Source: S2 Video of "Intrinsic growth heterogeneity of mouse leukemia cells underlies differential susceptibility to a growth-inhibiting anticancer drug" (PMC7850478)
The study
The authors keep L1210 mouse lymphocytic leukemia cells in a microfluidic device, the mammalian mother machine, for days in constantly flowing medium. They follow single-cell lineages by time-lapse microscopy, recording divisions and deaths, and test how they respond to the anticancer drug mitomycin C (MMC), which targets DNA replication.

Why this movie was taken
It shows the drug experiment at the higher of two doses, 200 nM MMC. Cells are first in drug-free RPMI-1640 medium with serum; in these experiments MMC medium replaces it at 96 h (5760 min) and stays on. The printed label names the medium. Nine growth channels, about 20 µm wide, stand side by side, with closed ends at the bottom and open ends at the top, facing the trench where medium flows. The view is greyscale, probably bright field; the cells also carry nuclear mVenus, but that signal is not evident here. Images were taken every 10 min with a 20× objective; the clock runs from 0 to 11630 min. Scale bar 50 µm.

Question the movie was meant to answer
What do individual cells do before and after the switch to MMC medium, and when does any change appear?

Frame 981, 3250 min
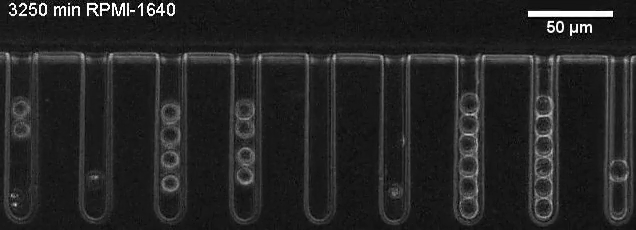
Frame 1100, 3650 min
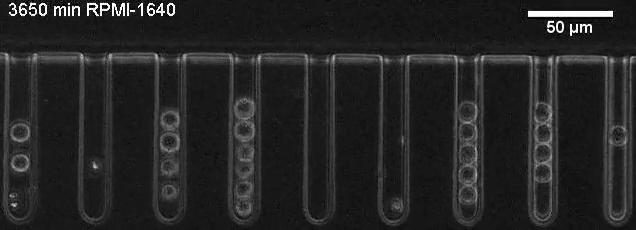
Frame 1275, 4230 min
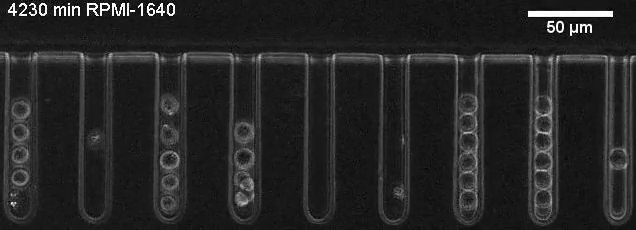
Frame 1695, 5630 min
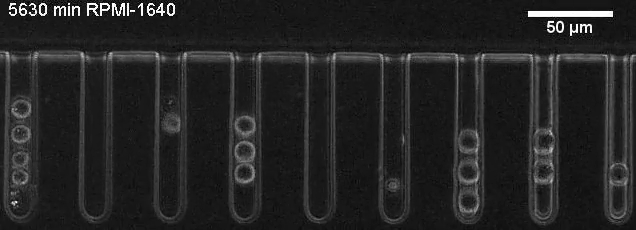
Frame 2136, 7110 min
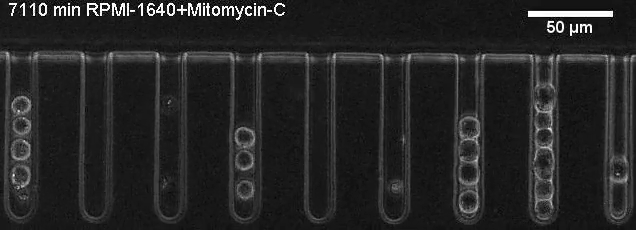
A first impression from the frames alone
Division slows in several channels before any drug while cells keep enlarging. Seen: cycles of roughly 9-12 h lengthen to about 16-20 h from about 4400-4850 min. The waiting cells become large: the seventh channel's three cells at 5630 min lie nearly 18 µm apart centre to centre, against roughly 10-13 µm in earlier columns. Inference: growth continues while division is delayed, which argues against simple nutrient shortage and for a cell-cycle delay. Similar timing in separate channels suggests a shared cause such as medium ageing, temperature, or accumulated light damage if mVenus was excited at each time point. This matters because large, delayed cells are also the phenotype later credited to mitomycin C.

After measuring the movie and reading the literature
Cells slow before the printed drug switch
In four of four normally cycling channels of this one movie, leukemia cells start dividing late before the label says the drug arrived, but the paper's own plots show no such early slowdown, and the mismatch would disappear if the movie clock ran about 20 hours behind the paper's clock, which could not be checked directly.

What could not be tested comes first: neither raw timestamps nor the deposited lineage table was available, and no movie lineage could be matched to a published row. The cause below is therefore inference.

The first reader was right about timing. In 4 of 4 normally cycling channels, one inner lineage each, division every 10.2 h (27 cycles, none above 12.7 h) gives way to one cycle of 15.6-18.7 h, born at 4430-5010 min. Two of these cycles end before the printed switch at about 5760 min, one level with it and one 6 h after, but all were at least 12.5 h old when the label changed. Columns stay in view, so divisions were not missed. The other channels were empty, lost or already slow.

Enlargement is weaker than claimed. It is clear in channel 4 (about 5-8% in diameter), possible in channel 7, where the quoted 18 um includes gaps, and not shown in channels 1 or 8. 'Growth continues while division is delayed' therefore holds for one channel, perhaps two.

The drug-free movie shows nothing similar: 10 of 10 cycles last 8.5-11.8 h. Light damage or culture ageing is thus unlikely, though 1 s fluorescence exposures were taken every 10 min.

The paper's 200 nM plot disagrees with the movie. Fast-lineage cycles born at 73.5-84 h reach 15 h in 0 of 16 cases, those born at 94-105 h in 7 of 8; the movie's, born at 73.8-83.5 h, in 4 of 4. Sliding the movie along that plot gives best agreement at +20 h, gain 15.1, and 18-22 h with any channel dropped. In a self-test, unshifted rows were placed near zero and rows shifted by 20 h near 17 h. Separately, the movie ends about 20 h before the published 200 nM curves.

Results against this: the fit rests mainly on the four delayed cycles (gain 2.7 without them); including slow lineages halves the gain to 8.1; one slow published cycle in the same window lasts 19.5 h; no image jump marks an earlier switch; and the movie may simply be cut short.

I put a clock or label error of about 20 h at 55%, which would make the 'pre-drug' delay an early drug response. The main rival, 27%, is a local disturbance: cells lingered at three channel mouths between 4833 and 5132 min, but flow could not be measured. Until timestamps are checked, this movie's label should not be used to time the drug response, and the delay should not be taken as new biology.

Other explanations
1. Clock right; a local disturbance of this field (weak perfusion, pH, temperature): about 27%. For: 4 of 4 channels together; cells linger at the mouths of 3 channels, ch8 (4833-4972), ch7 (5092-5132), ch4 (5012, one sampled frame), longer in ch8 than any stay before 4800. Against: no stage or background change then. Flow was not measurable, so untested.
2. Drug reached this field early: about 5%. Figs 3A and 3D would show it unless it was local.
3. Intrinsic heritable slow cycling (the paper's main finding): about 8%. For: slow lineages exist in Fig 3D, and sisters can share a state. Against: the published fit gives about 4% of cycles beyond 15.5 h, and four separate channels changed within about 10 h.
4. Accumulated light damage: about 3%. For: Methods state 1000 ms fluorescence exposures every 10 min. Against: S1 and Fig 1E show no slowing. The needed comparison of fields with and without excitation does not exist.
5. Medium ageing or temperature across the device: about 2%, against Fig 3A.
6. Divisions missed through washout: excluded for the four lineages.

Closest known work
Nearest, PMC7850478 (source, opened): the same 15-21 h cycles, but placed after drug addition in Fig 3D. What is left as new is only the mismatch between this movie's label and those plots, in 4 lineages.
PMC12974516 (opened in passages): drug-free L1210 lineages followed by mass, cycle 10.2 +/- 2.0 h; same normal length, and the passages I read describe no late synchronous slowdown.
PMC7718758 (opened in passages): cumulative light dose slows yeast growth above a threshold; same idea as the light rival, other organism.
PMC1977309 and PMC10620154 (search abstracts only, not opened): cell-cycle shift after mitomycin C in rat tumours; light-prolonged mitosis.
Checks. The search was short, so absence from print is not established.

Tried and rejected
Missed divisions: rejected. Stage, focus or illumination step at onset: none; large disturbances are at about 1750-2700 and 7300-7530 min. Matching single lineages to Fig 3D rows with a free offset: failed. The Fig 3A lull at 102-111 h and death times fit both clocks, so not used. Growth in ch1 and ch8: no clear enlargement. Automatic peak spacing splits contacts from gaps poorly in sparse columns. Shift test on pre-delay cycles alone: weak, gain 2.7. Shift test with slow rows included: gain falls from 15.1 to 8.1, peak still 20 h.

